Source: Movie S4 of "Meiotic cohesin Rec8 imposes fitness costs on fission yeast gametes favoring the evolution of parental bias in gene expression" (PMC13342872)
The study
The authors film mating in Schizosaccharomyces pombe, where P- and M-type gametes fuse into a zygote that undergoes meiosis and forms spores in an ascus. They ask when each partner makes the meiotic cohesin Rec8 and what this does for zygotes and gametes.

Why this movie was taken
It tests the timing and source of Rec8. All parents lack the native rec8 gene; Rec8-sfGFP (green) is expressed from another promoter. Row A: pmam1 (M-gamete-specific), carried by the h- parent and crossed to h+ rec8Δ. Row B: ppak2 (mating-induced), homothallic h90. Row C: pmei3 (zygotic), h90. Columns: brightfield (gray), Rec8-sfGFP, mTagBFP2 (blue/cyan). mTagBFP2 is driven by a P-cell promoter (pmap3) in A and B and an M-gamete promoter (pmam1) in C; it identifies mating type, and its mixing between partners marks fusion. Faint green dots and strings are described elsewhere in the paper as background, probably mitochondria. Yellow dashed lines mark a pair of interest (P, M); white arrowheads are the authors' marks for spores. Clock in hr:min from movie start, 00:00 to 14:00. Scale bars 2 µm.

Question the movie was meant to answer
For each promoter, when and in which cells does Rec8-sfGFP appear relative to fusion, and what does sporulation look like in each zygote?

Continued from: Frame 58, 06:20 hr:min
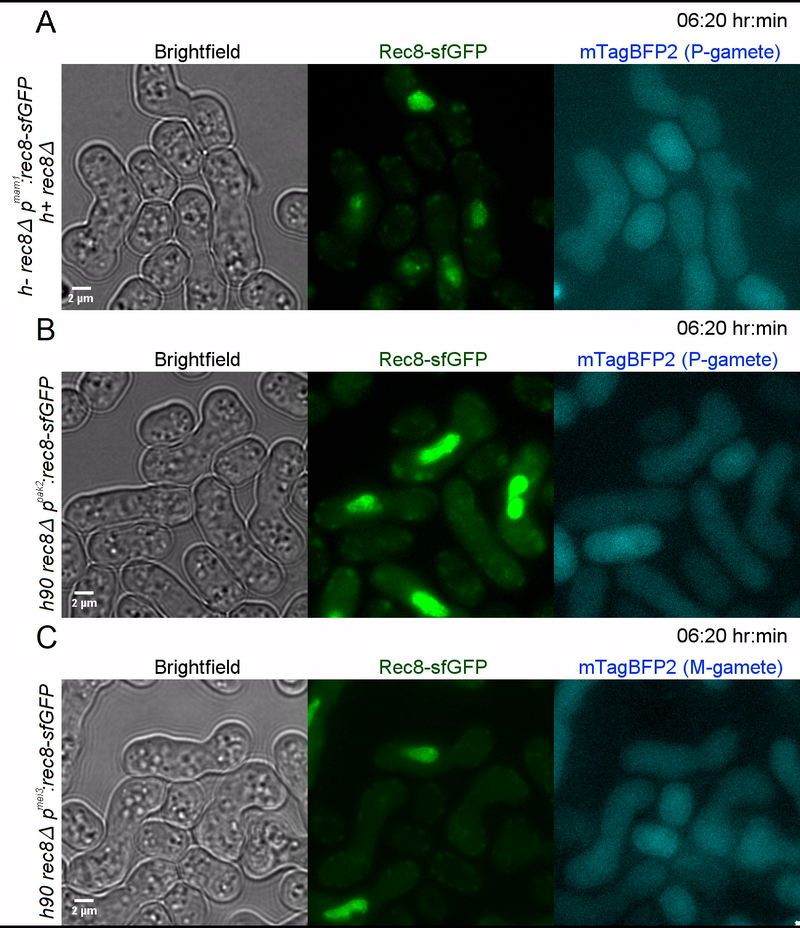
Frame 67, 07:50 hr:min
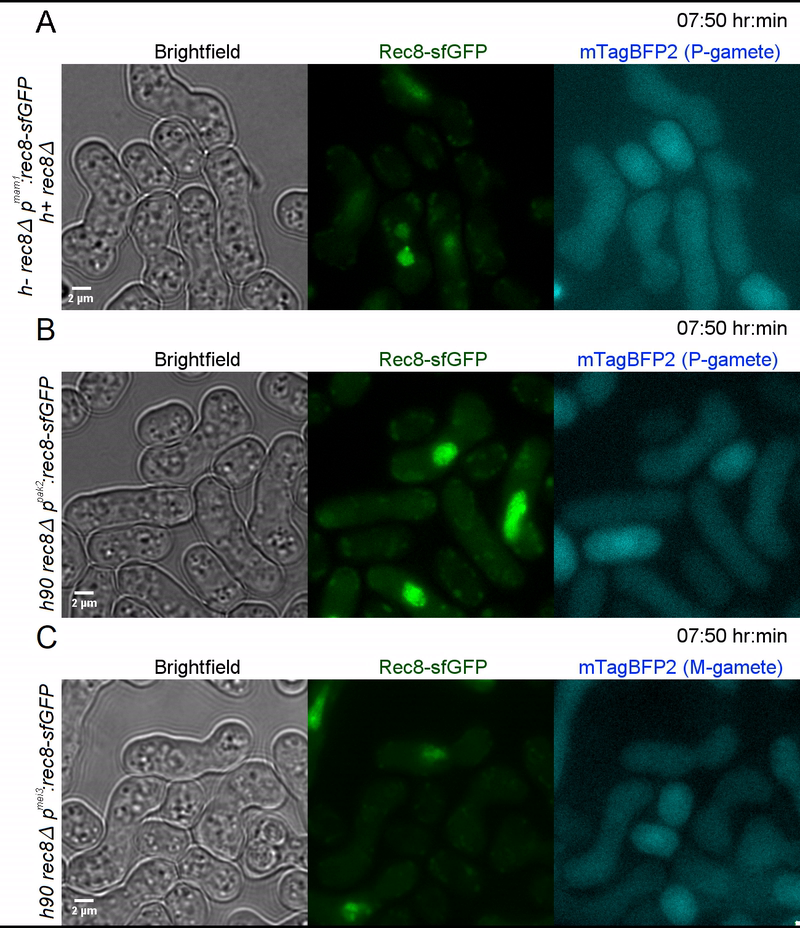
Rec8 loss, the likely mark of meiosis I, now reaches the pmam1 row. The marked zygote's nucleus gives way to two dim patches, one toward each end, at 07:10 and is blank by 07:20, about three hours after karyogamy; the second zygote fades to diffuse haze by 07:50. Meiotic progression thus doesn't stall on M-only Rec8, though correct segregation is unproven. A fifth pmam1 pair fuses: P reporter enters M by 07:10, a weak Rec8 patch shows in P by 07:30, and by 07:50 it sits beside M's brighter one, again probably by import.

In ppak2, the second zygote keeps a compact nuclear signal until 07:30, stretches it into a dim streak at 07:40 and loses it by 07:50, a fast loss fitting separase cleavage. The newest merges its nuclei by about 06:40 and stretches them into a long horsetail streak, while two others round up, perhaps ending prophase.

Among pmei3 cells, two zygotes that lost nuclear Rec8 now lose cytoplasmic haze too, suggesting degradation. A neighbouring cell contains distinct round bodies, probably the first spores. The marked zygote's Rec8 shrinks and dims but remains nuclear.

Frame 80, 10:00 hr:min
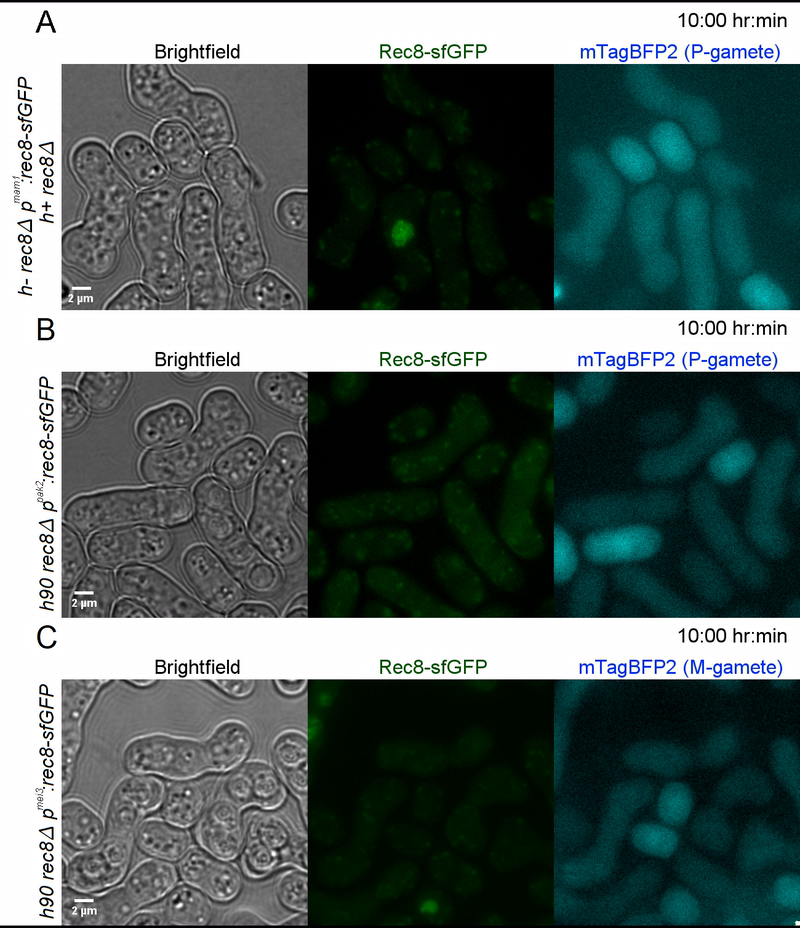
Several zygotes now leave meiotic prophase, and earlier ones start packing their genomes into spores. In ppak2, one zygote stretches its compact Rec8 body at 08:20 and shows two faint hazes toward opposite ends at 08:30. Two others round up, then stretch into a dimmer elongated signal (09:20 and 09:40) and go blank within about 20 minutes. This fits separase releasing Rec8 as the still-enclosed nucleus elongates in anaphase I, though chromosomes aren't visible.

The marked pmei3 zygote loses its remaining nuclear Rec8 abruptly between 08:10 and 08:20, and a lower zygote splits its signal into two patches at 08:00 before fading. At the lower edge, another cell lights a compact nuclear patch by 10:00, probably newly fused.

Two pmam1 zygotes lose Rec8 between 09:00 and 09:40. The fifth pair's nuclei have joined by 08:00, then stretch and round up again.

Round spore-like bodies now fill several pmei3 asci. The marked ppak2 zygote, which lost Rec8 first in that row, shows about four of broadly similar size, two in each half. pmam1 zygotes show none clearly, but they started later.

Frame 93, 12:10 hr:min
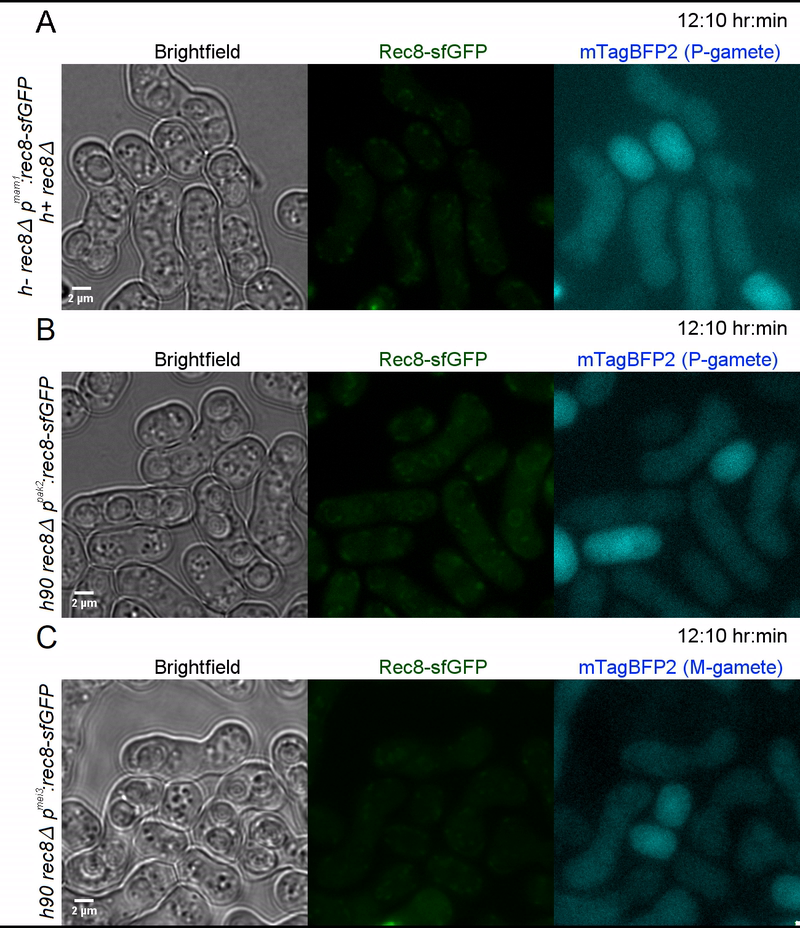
The pmam1 zygotes now sporulate, so their earlier lack of spores was a lag. By 12:10, round, walled-looking bodies occupy both ends and the neck of one bent ascus, and about four are outlined in the marked ascus. Forespore membranes have presumably enclosed the meiotic nuclei. Packaging alone doesn't prove that M-made Rec8 works, because zygotes without any rec8 also form spore-like bodies in another movie of this study; regular tetrads are the better sign, and counts in one focal plane stay uncertain.

The fifth pmam1 zygote keeps stretching and compacting its nucleus, turns ragged by 11:10, splits the signal into two dim patches at 11:20 and loses it by 11:30, about three and a half hours after karyogamy. Unmated P cells stay rich in P reporter without nuclear Rec8, supporting M-specific expression.

In ppak2, the marked ascus, a rod-shaped one and a bent one each hold about four bodies.

The marked pmei3 zygote instead outlines one large body in its P half, with granular cytoplasm elsewhere. The lower-edge pmei3 cell brightens two touching nuclei by 10:20, merges them by about 10:40 and later forms a streak, probably horsetail movement.

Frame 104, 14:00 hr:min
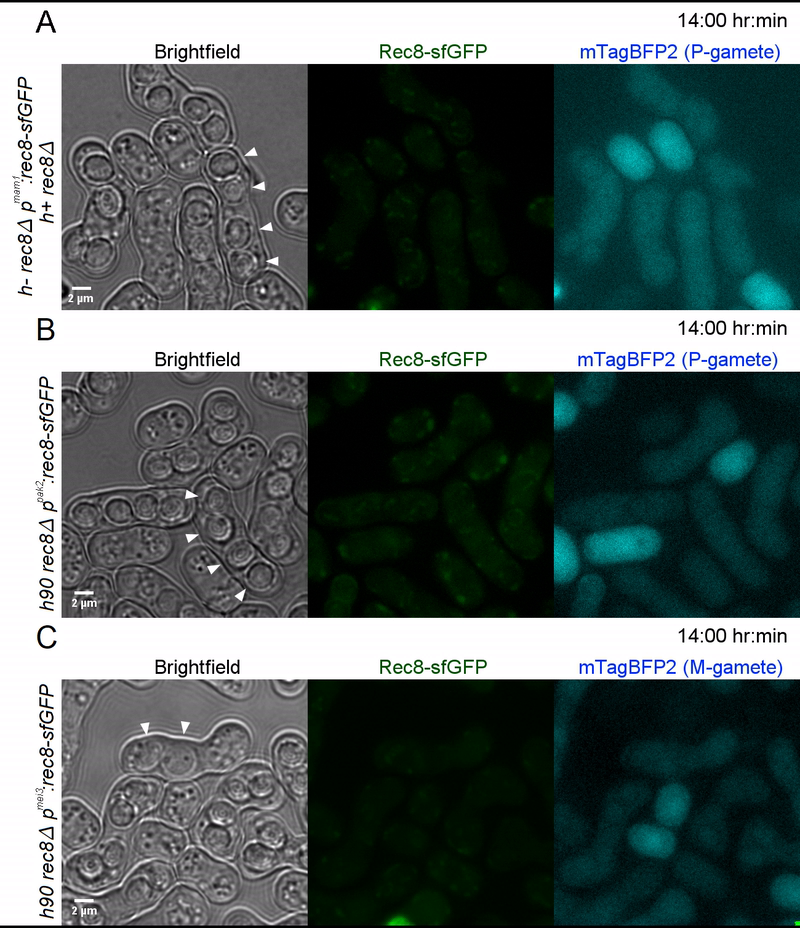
Spore packaging matures in all three rows, and the outcomes separate only partly. M-supplied Rec8 accompanies complete tetrads: the arrowed pmam1 ascus holds four well-outlined spores of similar size, and the bent and uppermost asci also show about four. In ppak2, the arrowed ascus and three neighbours, including the last of them to lose Rec8, each show about four.

The marked pmei3 zygote differs. The body in its P half sharpens and a second firms up near the neck by about 12:50, but none becomes clear in the granular M half, so only two are arrowed. Each spans roughly 3.7 µm, against about 2.8 µm for the pmam1 spores, so its genomes may have divided or been packaged abnormally. Neighbouring pmei3 asci, however, hold about four bodies, some unequal in size. Rec8 made after fusion might still be scarce when premeiotic S phase opens, about 35 minutes after fertilization in other work (PMC7815208), but the movie reports neither replication nor segregation, and out-of-focus spores remain possible.

Meanwhile, the lower-edge pmei3 cell keeps concentrated Rec8, so it is probably still in prophase.

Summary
Starved P and M gametes court with pheromones, fuse and enter meiosis as zygotes. Rec8 cohesin must be on chromosomes in time to hold sister chromatids together. The rows supplied it on different schedules.

The ppak2 P gamete held nuclear Rec8 at 00:00 and its M partner by 01:30. They fused by 01:50 and merged nuclei by 02:30. The pmam1 M gamete gained weak Rec8 by 02:10 and built it up until fusion at 03:30. Rec8 then entered the P nucleus (03:50), and karyogamy followed by 04:20. The marked pmei3 pair fused by 00:50, made Rec8 only from 01:00, and merged nuclei by about 01:40.

In all rows the merged nuclei stretched and reversed, consistent with horsetail movement, which does not itself need Rec8 (PMC4830870). They then lost Rec8, often as the signal stretched or split in two, probably at meiosis I: by 05:50 in the marked ppak2 zygote and the earliest pmei3 zygote, by 07:20 in the marked pmam1 zygote, and by 08:20 in the marked pmei3 zygote. Spores followed. By 14:00 the marked pmam1 and ppak2 asci showed four each, and the marked pmei3 ascus two.

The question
Timing and source are answered clearly. With pmam1, Rec8 appears before fusion in M only, then reaches the P nucleus through the shared cytoplasm (02:10, 03:50–04:20, repeated in four more pairs). With ppak2, both gametes load Rec8 before fusion (00:00–01:40). With pmei3, Rec8 follows reporter mixing by 10 to 20 minutes (00:10–00:20 in a neighbour, 00:50–01:00 in the marked pair), so it is zygotic.

Sporulation is answered partly. At 14:00, pmam1 and ppak2 asci mostly show tetrads. The marked pmei3 zygote shows two large spores, but neighbouring pmei3 asci hold about four bodies, some unequal. This suggests that Rec8 from one gamete before fusion can be enough and that zygotic Rec8 is less reliable. However, zygotes without any rec8 also form spore-like bodies in another movie of this study, single-plane brightfield limits counts, and segregation, S phase and viability were not seen.

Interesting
1. pmei3 zygotes hold nuclear Rec8 longer. From karyogamy to loss took about 5 to 6.7 hours in four pmei3 zygotes, against 3 to 4 hours in five ppak2 and 3 to 3.5 hours in four pmam1 zygotes; native Rec8 in another movie of this study lasted roughly 4 to 5 hours. Late cohesion might delay prophase exit: blocked meiotic replication prolongs horsetail movement through the Cds1 checkpoint (PMC4359684). Strain or recording differences could contribute. Confidence is moderate. Timing spindles and replication foci, with and without cds1, would test this.

2. Dim pmam1 Rec8, shared between two nuclei, still accompanies four spores, while bright pmei3 Rec8 does not ensure them. In other movies of this study, a native rec8 allele in M alone makes little Rec8 before replication and leaves uneven chromatin masses. So making it before fusion may matter more than amount or parent. Confidence is moderate, because different promoters change timing and amount together. Titrating an inducible rec8 before and after fusion, then scoring labelled centromeres and spore viability, would separate them.

3. The P nucleus gained Rec8 before M in the marked ppak2 pair, the marked pmei3 pair and, probably, a neighbouring pmei3 pair. With pmei3, P-side activation of transcription is plausible; with ppak2, P may simply respond to pheromone earlier. Confidence is low. Scoring many pairs, with nascent-RNA imaging of each nucleus, would test it.

